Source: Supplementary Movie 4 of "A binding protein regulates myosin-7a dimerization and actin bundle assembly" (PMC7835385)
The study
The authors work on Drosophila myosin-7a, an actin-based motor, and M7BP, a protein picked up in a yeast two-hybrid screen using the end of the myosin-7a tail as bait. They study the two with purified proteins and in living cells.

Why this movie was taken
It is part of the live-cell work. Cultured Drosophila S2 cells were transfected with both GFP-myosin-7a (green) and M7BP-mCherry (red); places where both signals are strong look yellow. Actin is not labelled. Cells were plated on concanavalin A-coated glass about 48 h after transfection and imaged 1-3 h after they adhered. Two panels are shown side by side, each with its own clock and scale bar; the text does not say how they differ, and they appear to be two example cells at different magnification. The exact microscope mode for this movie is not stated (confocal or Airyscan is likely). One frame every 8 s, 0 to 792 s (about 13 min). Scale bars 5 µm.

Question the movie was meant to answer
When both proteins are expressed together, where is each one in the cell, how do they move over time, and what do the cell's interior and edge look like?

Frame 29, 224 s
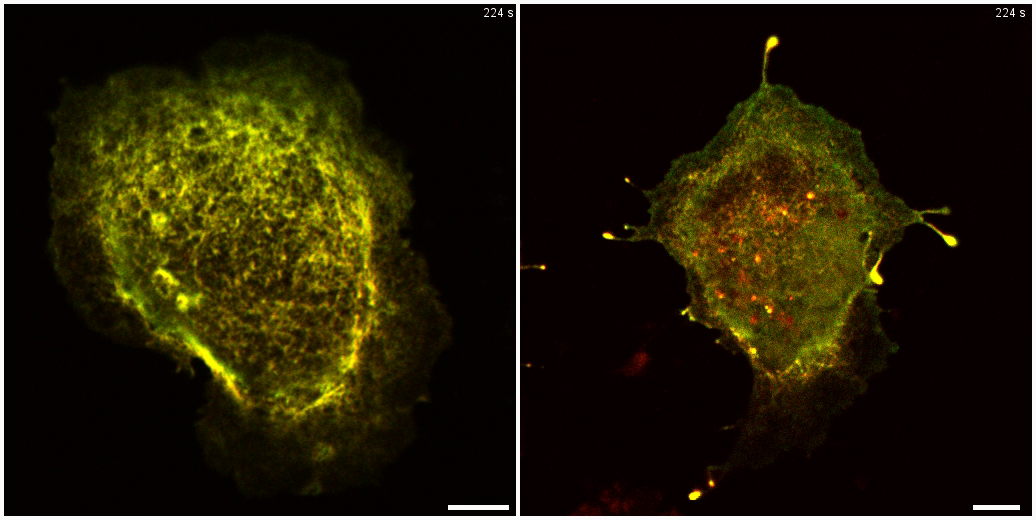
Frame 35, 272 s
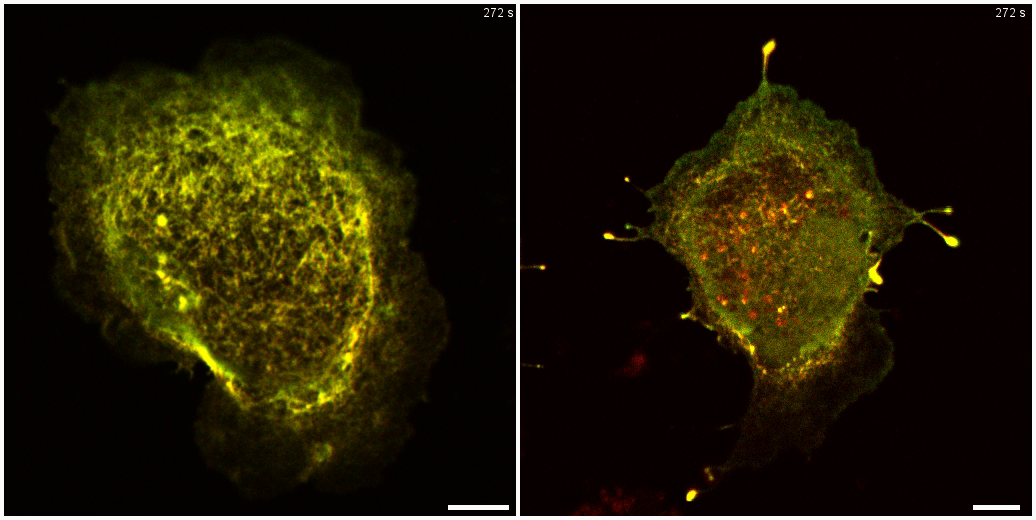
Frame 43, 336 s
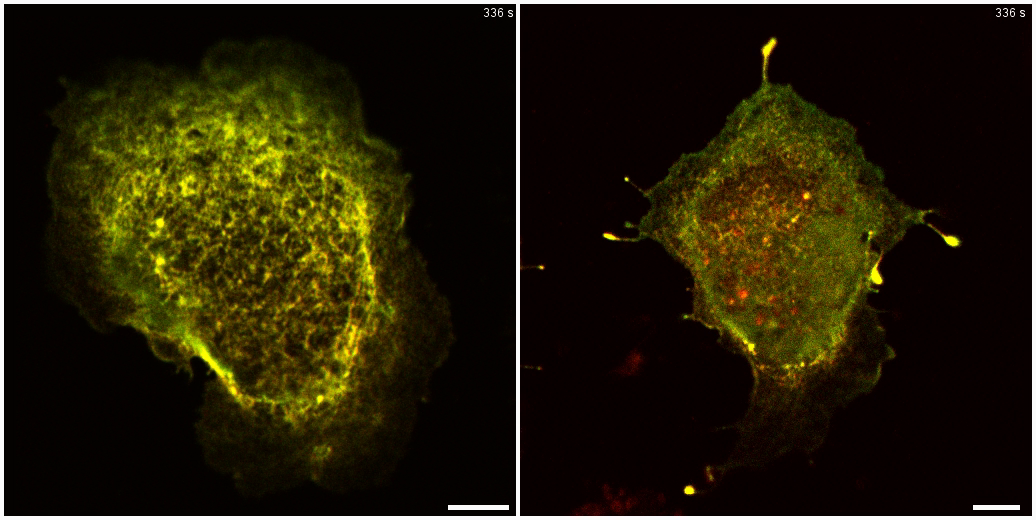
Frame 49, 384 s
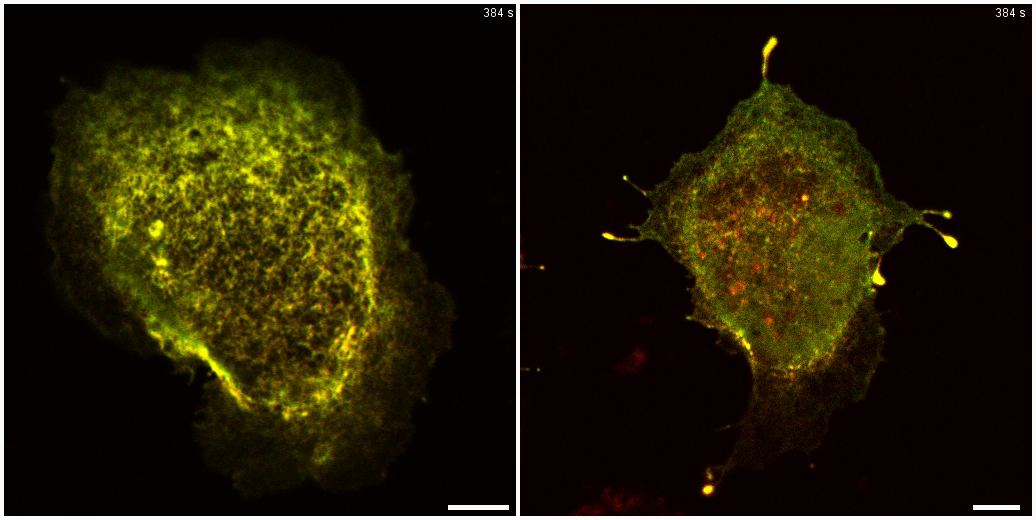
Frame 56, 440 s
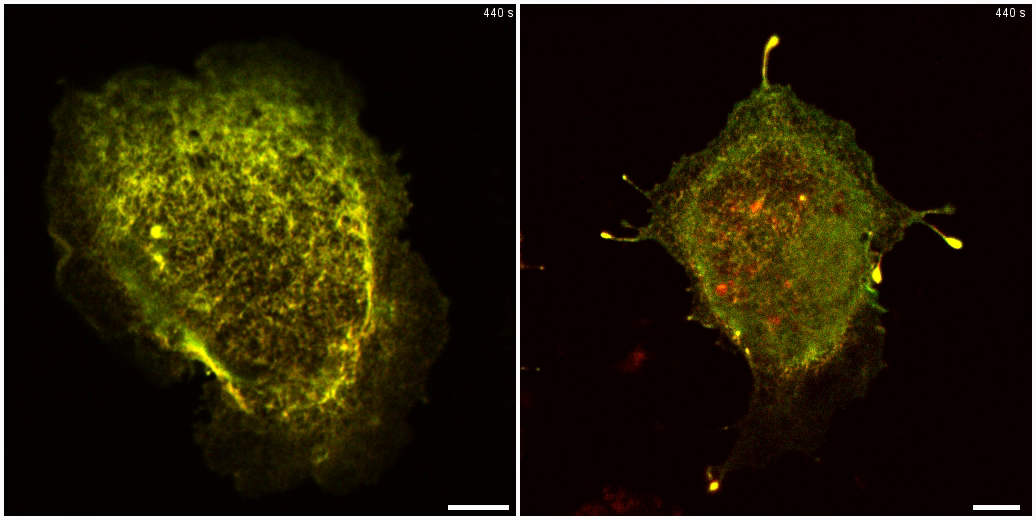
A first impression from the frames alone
One site repeats a loose/ring-to-solid cycle about every 190 s, then stops. From 200 s the same spot, within about 1 µm, is loose or ring-like near 200, 384 and 576-600 s. It is solid near 240-290, 424-470 and from 608 s. Successive open phases are therefore about 185-195 s apart, with closing taking tens of seconds and both proteins changing together. The next opening, expected near 770-790 s, does not come: the body stays solid. The 0-88 s body lies about 2 µm away and is not counted. Repeated actin flashes on one compartment, or vacuole filling and collapse, would explain a fixed place with a repeating course. With only two intervals this is a hint of rhythm; slow focus oscillation or a rolling vesicle could mimic it.

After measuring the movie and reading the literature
New rings close beside one bright spot
In one cell carrying tagged myosin-7a and its partner M7BP, three micrometre-sized rings shrank into solid bright spots at nearly the same place, and two of the three formed beside the spot left by the ring before, so this is not one spot reopening and three events are too few to show a rhythm.

The causes cannot be tested in this movie: actin, membrane and fluid are unlabelled, there is one optical plane, and no inhibitor was used. What follows is about events in one cell.

At one patch near the concave edge, 3 of 3 reported closures are there. A ring of both proteins shrinks and leaves a solid bright body at 240, 416 and 608 s, 176 and 192 s apart. The image does not drift. The outer radius shrinks as well as the hole, in these three and in a fourth ring about 6.6 µm away, so the rings do not merely fill in.

The first reader took this as one object opening and closing. The pixels say otherwise. In both later events (2 of 2) the old solid body is still present when the new ring appears, 0.5-0.6 µm from the new hole, with a clear valley between them. The second ring forms at the lower left of the first residue, the third at the upper right of the second. The first ring closes around a hole visible since at least 72 s, so its 'opening' at 200 s is late closing.

The rhythm is not established. Two intervals this similar arise in 6-8% of random triples, and autocorrelation shows no peak. 'Then stops' cannot be tested, because the next closure would fall on the last frame.

Other measurements limit the reading. The second ring is incomplete late on, the third fills mainly in its last 16 s, and mesh sharpness changes around the third event. Saturation hides true brightness. A hollow object sinking out of its middle plane remains possible. The closures were not found in the one other movie opened, and the second cell's best candidates were filopodial tips, bright edge bodies or texture, so the finding rests on 1 of 2 cells in this movie. Red and green rise together, giving no order of arrival.

The most likely reading is a run of coated compartments or mesh holes closing in one active patch. The paper prints this cell in Fig. 5B, where the body and a ring can be seen, but the legend and passages read do not mention them. The nearest known result is contraction of actin-myosin coats on fused secretory vesicles, followed by squeezed macropinosomes. What is left as new is the myosin-7a-M7BP pair on closing rings and the next ring forming beside the last residue, seen twice. Z-stacks with actin, membrane and dextran in many cells would decide.

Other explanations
1. One compartment reopening with repeated actin flashes (first reader): about 0.1. For: same spot to about 1 µm. Against: 2 of 2 later rings coexist with the old body.
2. A hollow or rolling object moving through focus: about 0.15. For: an off-centre section of a shell also looks smaller and solid, so the shrinking outer radius does not exclude it; mesh sharpness changes around E3. Against: residue and new ring share one plane while the mesh stays visible. The deciding test, a z-stack, cannot be run.
3. Overexpression aggregates: about 0.1. For: the tail fragment aggregates, more so with M7BP. Against: 4 hollow rings that shrink.
4. Mesh hole without a membrane: about 0.3 as the identity of the lumen, inside the best explanation. For: dense mesh with many holes, ring-like loops in Supplementary Fig. 5D. Against: only 9 of 1,067 hole seeds met strict closure criteria, 4 of them E1 itself and 5 at the bright right rim; but those criteria missed E2, E3 and lowA, so the rate is a poor guide.
5. A true pacemaker near 190 s: about 0.05, judged separately. For: 176 and 192 s. Against: n=2, 6-8% by chance, no autocorrelation peak.

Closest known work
Nearest opened: PMC4359923. Actin coats with myosin II contract around fused secretory vesicles in alveolar cells. Same: a coat closing on a round compartment over minutes. Differs: known fusion event, myosin II, actin labelled. Left as new: the myosin-7a-M7BP pair on such closing rings, and 2 of 2 later rings forming beside the last residue.
PMC8590015 (opened): new macropinosomes coated in crosslinked actin and Myo1E, appearing squeezed. Differs: mammalian cells; the coat is shed, not collapsed to a solid body.
PMC9678364 (opened): filament turnover against myosin activity decides rings or collapsed clusters. Differs: whole-cell T-cell rings and simulation.
Abstract only: PMC10038153 (actomyosin on Drosophila glue granules), PMC9203271 (macropinosome shrinkage by ion loss), PMC5496739 (myosin-VIIa and secretory granules). Repeated actin flashes on phagosomes: a lead from memory, not returned by searches.

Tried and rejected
Brightest-point tracking with hole filling failed through saturation and jumps between neighbours. Unseeded or greedy lumen trackers wandered for E1 and E2; seeded tracking replaced them. The ring template found E1, E3 and lowA but was weak for E2, so it cannot prove absence. In Movie 5 its top candidates were mesh loops. In the second cell it mainly hit filopodial tips, bright edge bodies and texture. The hole-closure control found E1 but missed E2, E3 and lowA. Autocorrelation found no period. Movies 1-3 are purified proteins on glass and were not opened.

